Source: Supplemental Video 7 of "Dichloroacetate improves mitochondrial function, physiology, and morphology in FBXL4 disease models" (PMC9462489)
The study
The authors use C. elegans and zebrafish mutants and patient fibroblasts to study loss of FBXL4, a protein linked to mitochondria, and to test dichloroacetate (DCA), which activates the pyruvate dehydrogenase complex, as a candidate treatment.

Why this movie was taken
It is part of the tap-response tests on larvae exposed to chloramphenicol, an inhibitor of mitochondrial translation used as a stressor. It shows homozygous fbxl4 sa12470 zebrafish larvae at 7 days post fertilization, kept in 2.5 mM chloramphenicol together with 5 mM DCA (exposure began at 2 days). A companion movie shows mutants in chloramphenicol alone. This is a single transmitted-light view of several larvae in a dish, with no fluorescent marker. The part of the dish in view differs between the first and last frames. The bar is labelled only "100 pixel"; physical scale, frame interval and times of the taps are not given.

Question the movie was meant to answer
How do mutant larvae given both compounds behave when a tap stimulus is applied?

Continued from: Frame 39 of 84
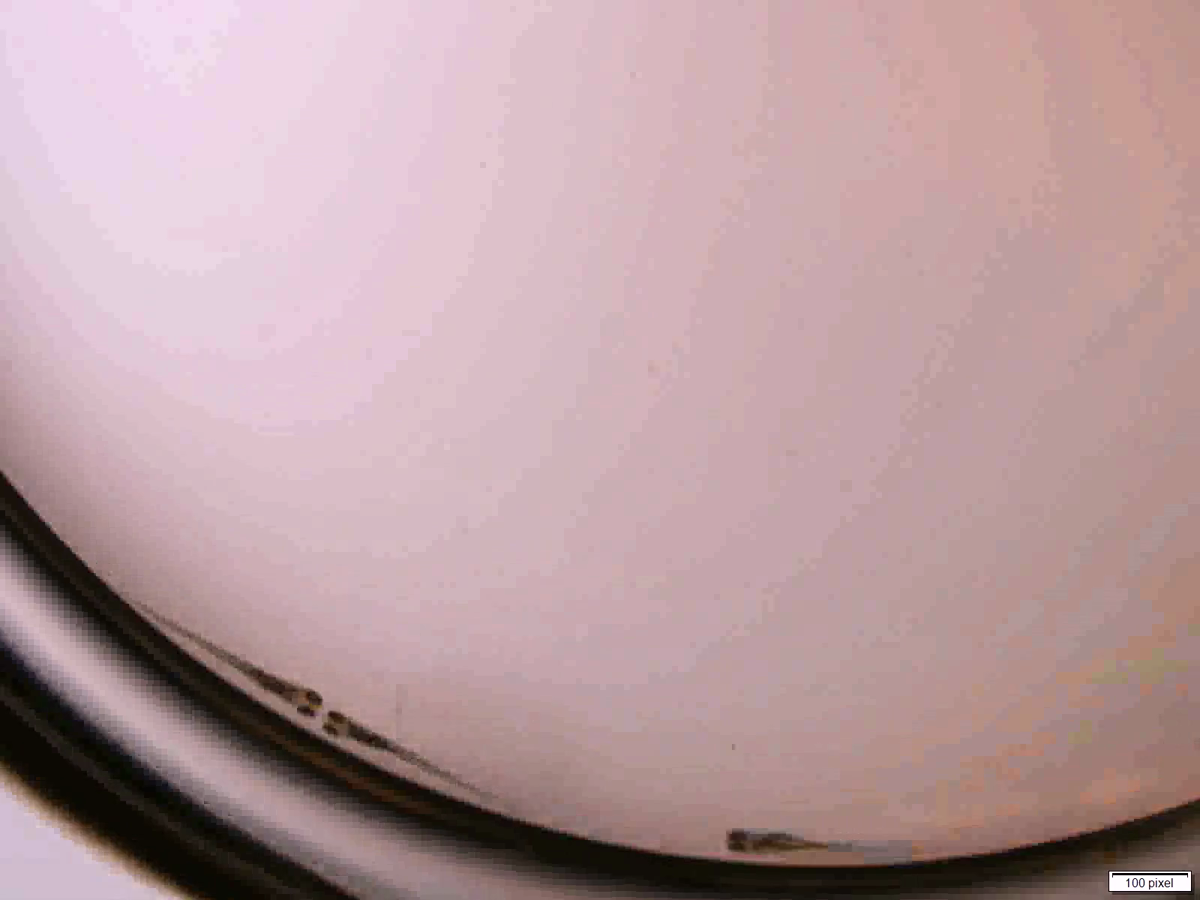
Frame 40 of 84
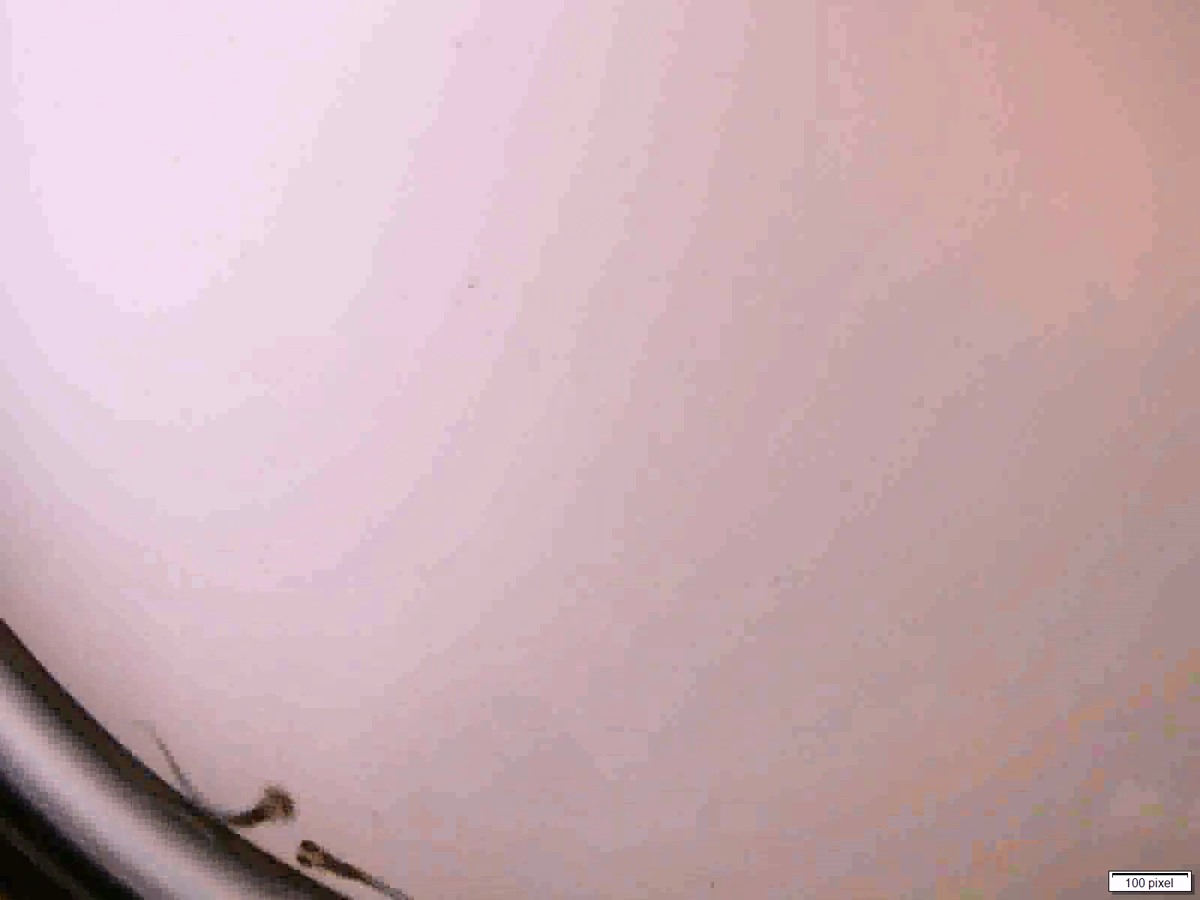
The startle circuit, or a spontaneous turn command, ends the quiet spell in one of the nose-to-nose larvae. Its straight trunk bends by roughly 70 to 80 degrees into an open C, with head and tail both swinging toward open water while mid-body presses against the wall. Bulk contraction of the trunk muscle on the open-water side explains this shape, since transport by the plate would not fold the larva. The head is blurred while its sibling stays sharper, so the bend is probably still under way and fits the first stage of a C-start.

The circuit was therefore neither silenced by fatigue nor fully habituated, and ATP again supports strong contraction. The sibling remains straight and moves almost with the plate, although it lay nearly in contact. A tap near one larva's threshold, head touch or spontaneous firing could each explain this difference. The third larva has been carried out of view, so its response is unknown.

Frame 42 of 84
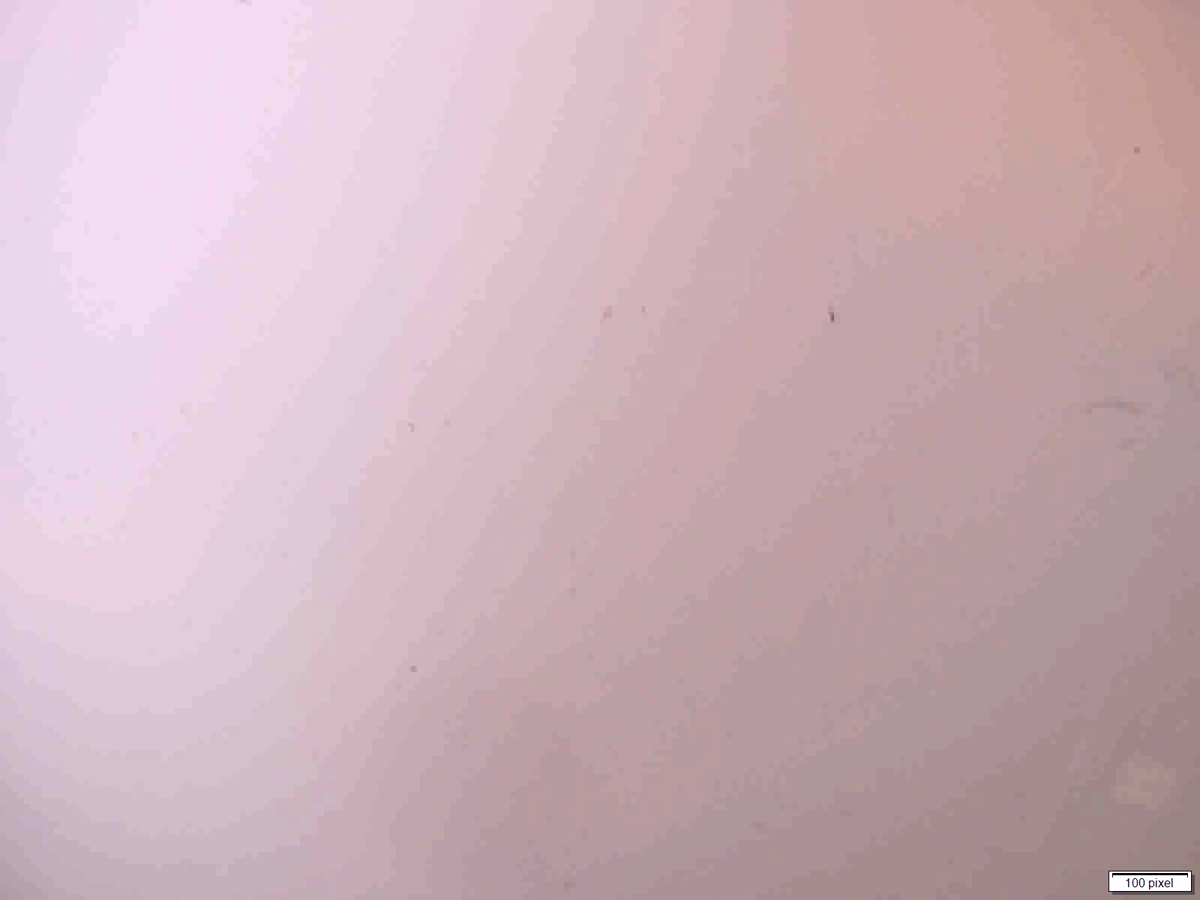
The startle or turn bout in the wall larva moves from bending to propulsion. By frame 41 its trunk has straightened, and its head lies roughly two-thirds of a body length farther into open water than plate movement alone would put it, with its heading turned about 50 degrees from its resting line along the wall. The C-bend was therefore the start of a bout, probably followed by opposite-side trunk contraction, so ATP again covered both phases. Its sibling is carried almost out of view with the plate, with no clear sign of joining in.

The swimmer now shows its belly in profile and no longer both eyes evenly, so it has rolled toward its side on leaving the wall. This fits imperfect vestibular or buoyancy control, with the wall perhaps having propped it upright, though a brief banking roll is possible.

By frame 42 the plate has shifted by well over a body length and no larvae remain in view. Their absence is neither escape nor failed response.

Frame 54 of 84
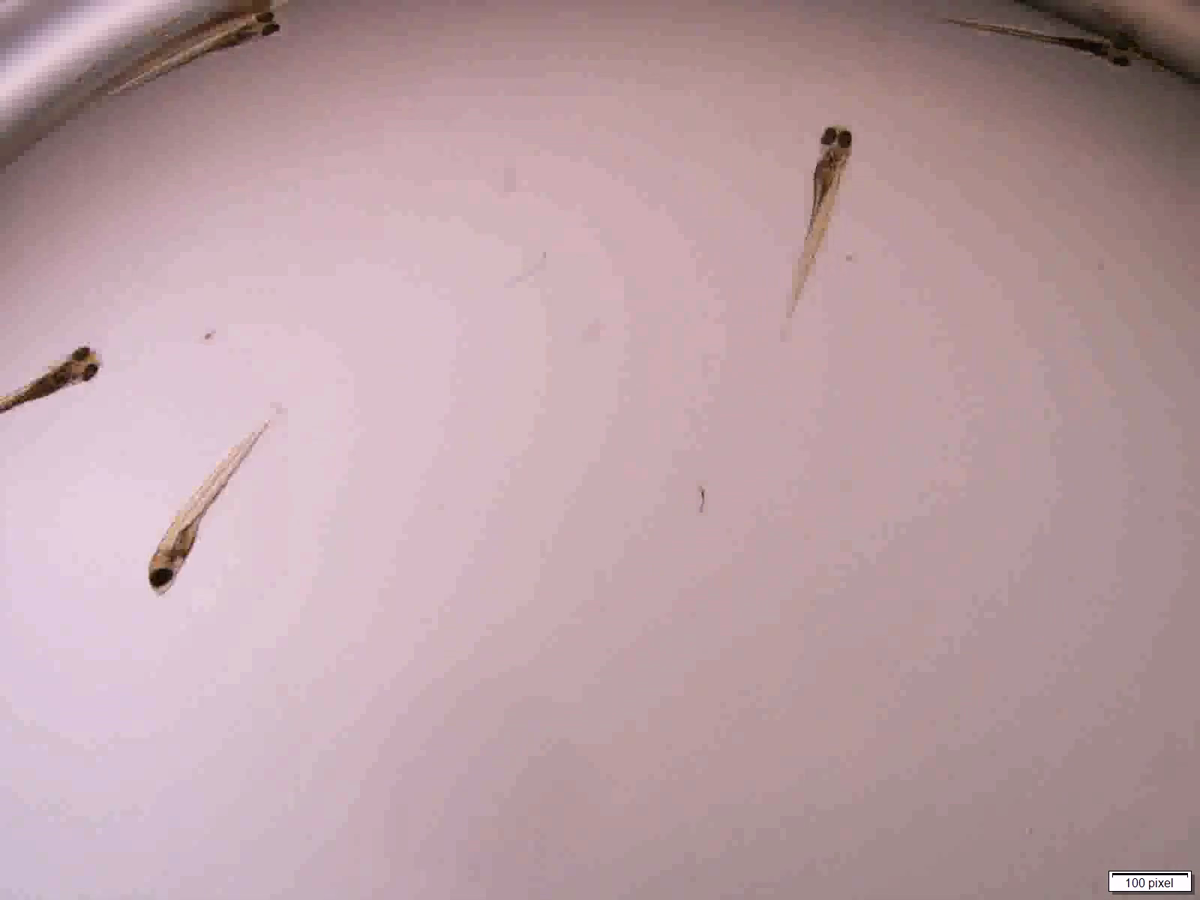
The swim circuits drive one modest bout here, while the other larvae rest and one loses its upright posture. As the plate is repositioned, a larva enters headfirst between frames 47 and 49, gains roughly half a body length beyond the debris shift by frame 52, and then slows, adding less than a tenth by frame 54. Its trunk muscle probably powered this; no tap is evident, so it may be spontaneous.

Another open-water larva shows both eyes at frame 44, but its eyes gradually merge into one by frame 54, so it rolls onto its side without visible tail beats. It lags and catches up with the plate by under a fifth of a body length, fitting passive water movement. In other zebrafish larvae, a slight vestibular bend near the swim bladder rights the body without swimming, and deflating the bladder abolishes this (PMC10006170), so either weak vestibular correction or an uninflated bladder could explain the roll. Two siblings in open water still show both eyes, one of them resting and the other after swimming, so wall support is not required for upright posture, as I suggested at frame 42. Balance differs between siblings, without showing what DCA contributes.

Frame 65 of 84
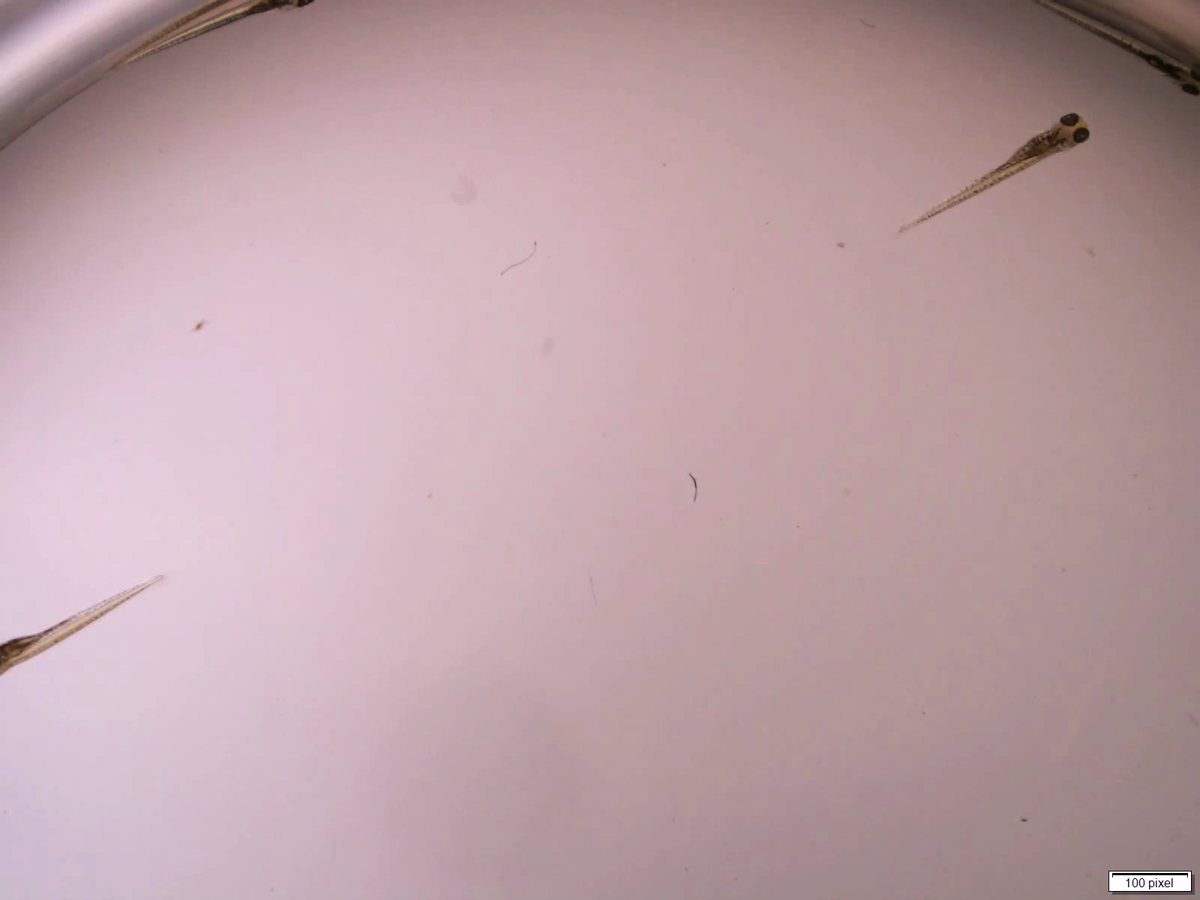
The startle circuit probably fires again, in the most widely shared response so far, just after a ripple-like band at frame 56 that may mark a tap. By frame 57, while debris barely moves, one open-water larva has turned about 55 degrees and travelled nearly a body length, its trunk still bent in a shallow S, as left-right alternating contraction would produce. The side-lying larva turns less, swims off with a curved tail and now shows both eyes. Side-lying therefore had not disabled its startle or motor pathways, and it can roll upright during swimming, probably by vestibular reflexes; larvae elsewhere also recover from roll by swimming (PMC10006170). The larva at the edge of view leaves its place, a curved, speed-blurred tail crosses another part of the edge, perhaps the same larva, and the two at the wall advance by smaller amounts through frame 59.

By frame 61 the open-water trunks are straight; the larva still fully visible rests upright through frame 65, while the other's slight reorientation fits passive settling. Spinal output has probably stopped after a brief bout. ATP still supports repeated responses, but the initial bend and latency remain unresolved, and DCA's contribution is untested.

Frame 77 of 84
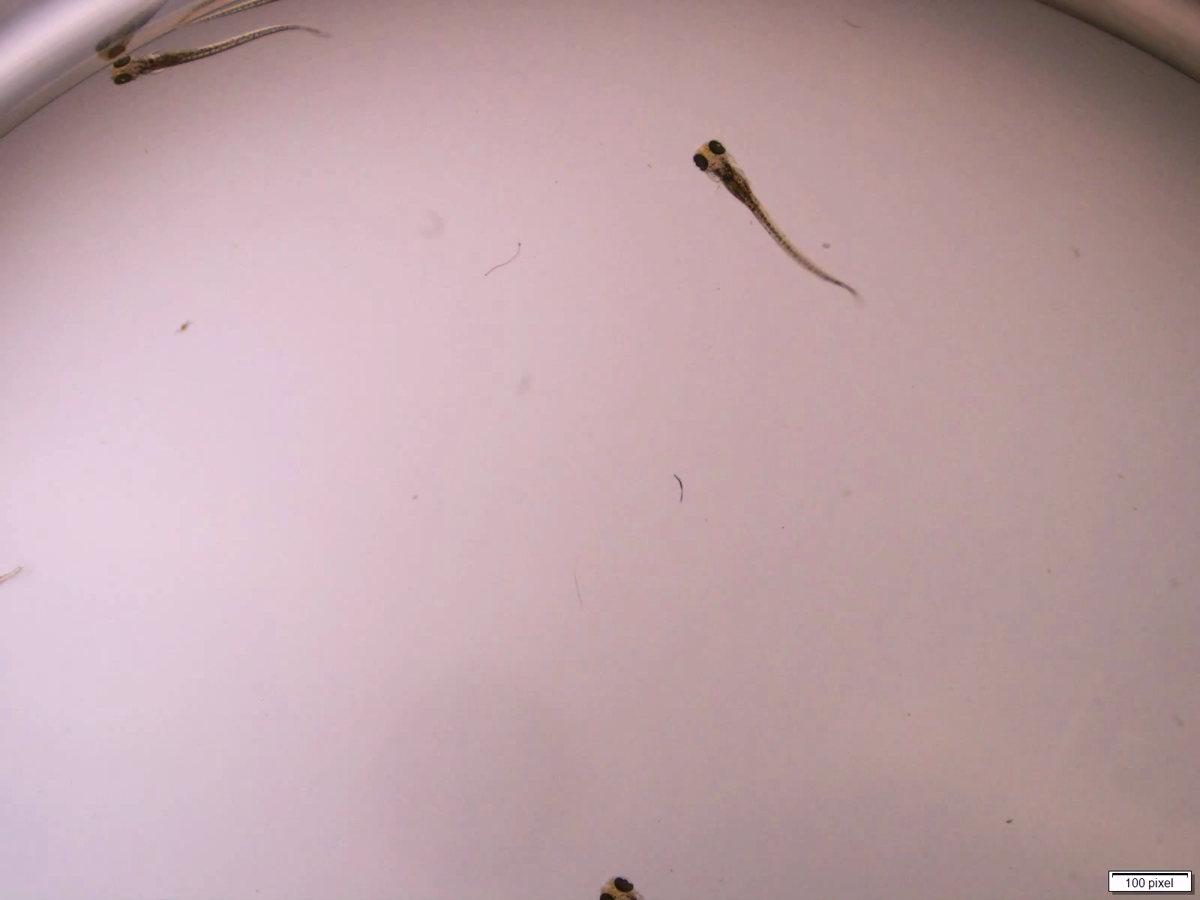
The startle circuit probably fires again, after one larva has already begun to move. At frame 66 a head reaches the edge of view while the visible siblings stay at rest. By frame 67, with debris barely shifting, that larva has probably swum into open water, the upright open-water larva appears to have reversed by roughly 130 degrees and covered more than a body length, and at least two others have advanced. Such wide recruitment favours a shared stimulus, though the early starter could have swum spontaneously or disturbed its siblings. The newcomer travels about 1.3 body lengths headfirst from frame 67 to 69, its tail curving first one way, then the other. This is direct support for alternating left and right trunk contraction, driven by spinal circuits. It slows by frame 71, straightens, and rests through frame 75.

A second, staggered bout follows. A larva at the far edge of view shifts and one comes into view beside the wall by frame 75. By frame 77 the wall larva has swum most of a body length, and the open-water larva, quiet until then, has turned roughly 30 degrees and gained two-thirds of a body length. This spread in timing could reflect different thresholds, disturbance by siblings or spontaneous swimming.

The open-water larva stays upright throughout, and ATP supports another bout after a short rest. Neither habituation nor exhaustion has silenced the response, but DCA's contribution remains untested.

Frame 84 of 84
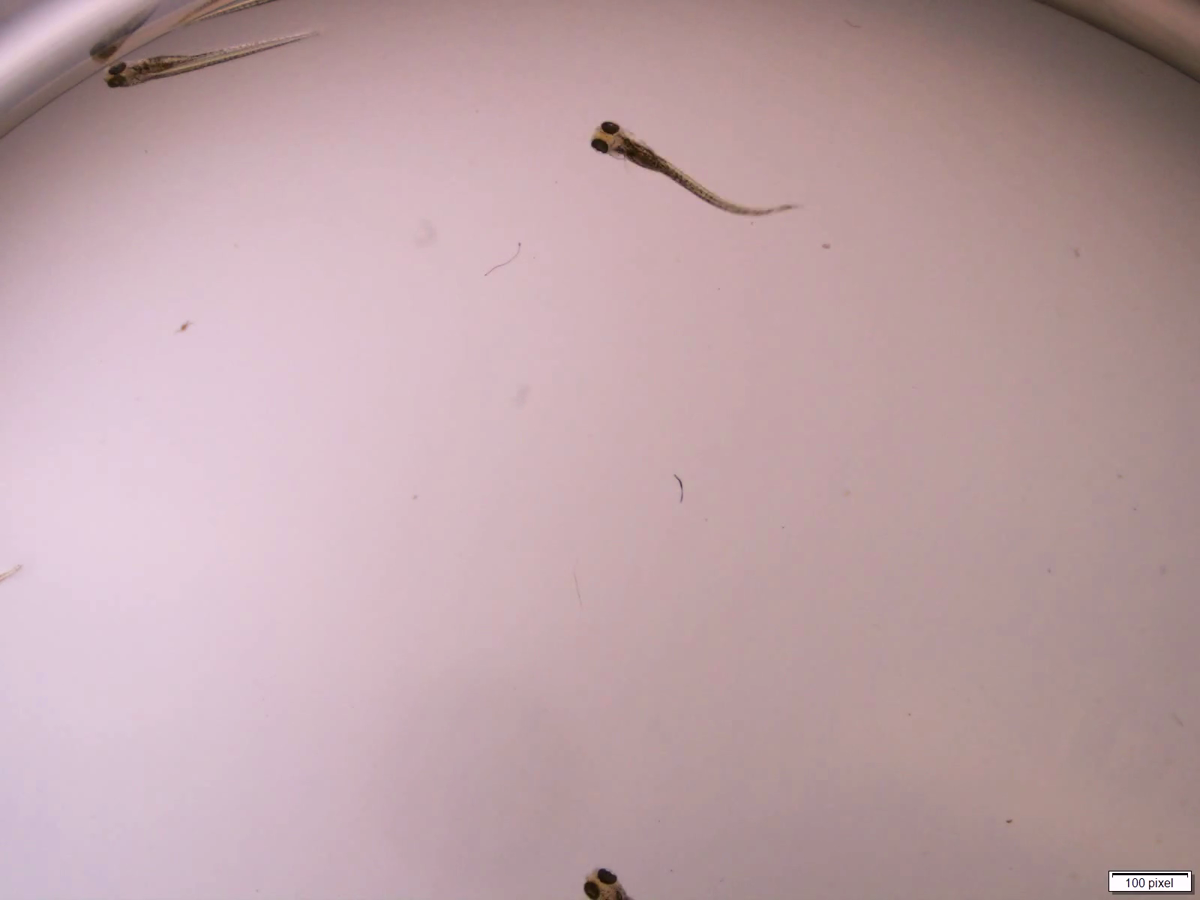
The swim circuits bring one bout to rest and then start another, this time mainly in a single larva. The open-water and wall larvae both straighten their tails by frame 79, so spinal motor output has probably stopped in both. After resting through frame 81, the open-water larva throws its trunk into a shallow S at frame 82. By frame 84 its tail curves the opposite way and it has travelled about half a body length headfirst, turning roughly 25 degrees while debris stays put. This reversal again fits alternating left and right trunk contraction; the near-identical bent poses at 82 and 83 look like a repeated frame, not a held contraction.

The wall larva stays straight and the one at the lower edge shifts by under a tenth of a body length, so a spontaneous bout is more likely than a shared startle. The swimmer remains upright, and its ATP supply still supports repeated swimming at the movie's end. Whether DCA preserves this capacity needs the chloramphenicol-only mutants.

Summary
In healthy zebrafish larvae, a tap excites inner-ear hair cells, hindbrain Mauthner and related neurons trigger a fast bend, and spinal circuits alternate left and right trunk contraction to swim away. All of this needs ATP, which FBXL4 loss and chloramphenicol should limit. Here four mutants lie still on their sides in one unchanging opening pose, then all move or bend by frame 11, just after the plate is probably jolted; most fall quiet by about frame 17. Uneven bouts follow at frames 22 to 29. At frames 30 to 32 one larva turns sharply by roughly 130 degrees and its visible siblings swim. All rest from 32 to 39, even while the plate is moved. One larva forms an open C at frame 40 and swims off by 41. Shared bouts recur at 56 to 59, after a ripple, and at 66 to 69, staggered swimming at 75 to 77, and a probably spontaneous bout at 82 to 84. Motor circuits and trunk muscle therefore stay capable of repeated activity, with enough ATP for short bouts.

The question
Partly answered. Mutants given both compounds can make brisk, probably tap-evoked movements: several larvae turn and swim, then stop within a few frames. The best evidence is the near-simultaneous movement at frames 9 to 11, 30 to 32, 56 to 59 and 66 to 67; frame 40 shows a C-shaped bend in one larva. Responses differ between siblings, and none is seen during the plate movements of frames 36 to 39. In the chloramphenicol-only companion, four of the six larvae fully in view at the start never visibly bend or swim, being only pushed or turned in place, while two swim and others swim in. Here all four larvae first in view respond. The direction fits a benefit of DCA, but one short recording each, with unmatched taps and no wild type, cannot establish it. Tap times are unmarked, every fifth frame or so repeats its predecessor, the plate moves and larvae leave view, so response rate and latency cannot be scored.

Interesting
1. Posture varies. All four larvae appear side-lying at frame 1, and one rolls onto its side by frame 54 but shows both eyes after swimming at frame 57. In other larvae, deflating the swim bladder abolishes righting without swimming (PMC10006170), so an uninflated bladder, or weak vestibular control, with righting intact during swimming could explain this. Moderately sure of the rolling, unsure of the cause. Test with side-view filming, swim bladder scoring and otolith and hair-cell imaging.

2. Siblings respond unequally or late (frames 22 to 32; 40). Thresholds, slower non-Mauthner pathways or mtDNA content may differ. Sure of the variation, unsure of the cause. Test with calibrated taps, high-speed video and mtDNA measurement in each larva.

3. Bouts recur after short rests without obvious failure, so ATP may be limiting only under heavier demand. Low confidence, because identities are lost. Test with rapid tap trains in tracked larvae, measuring ATP and lactate, with DCA, chloramphenicol and wild-type controls.

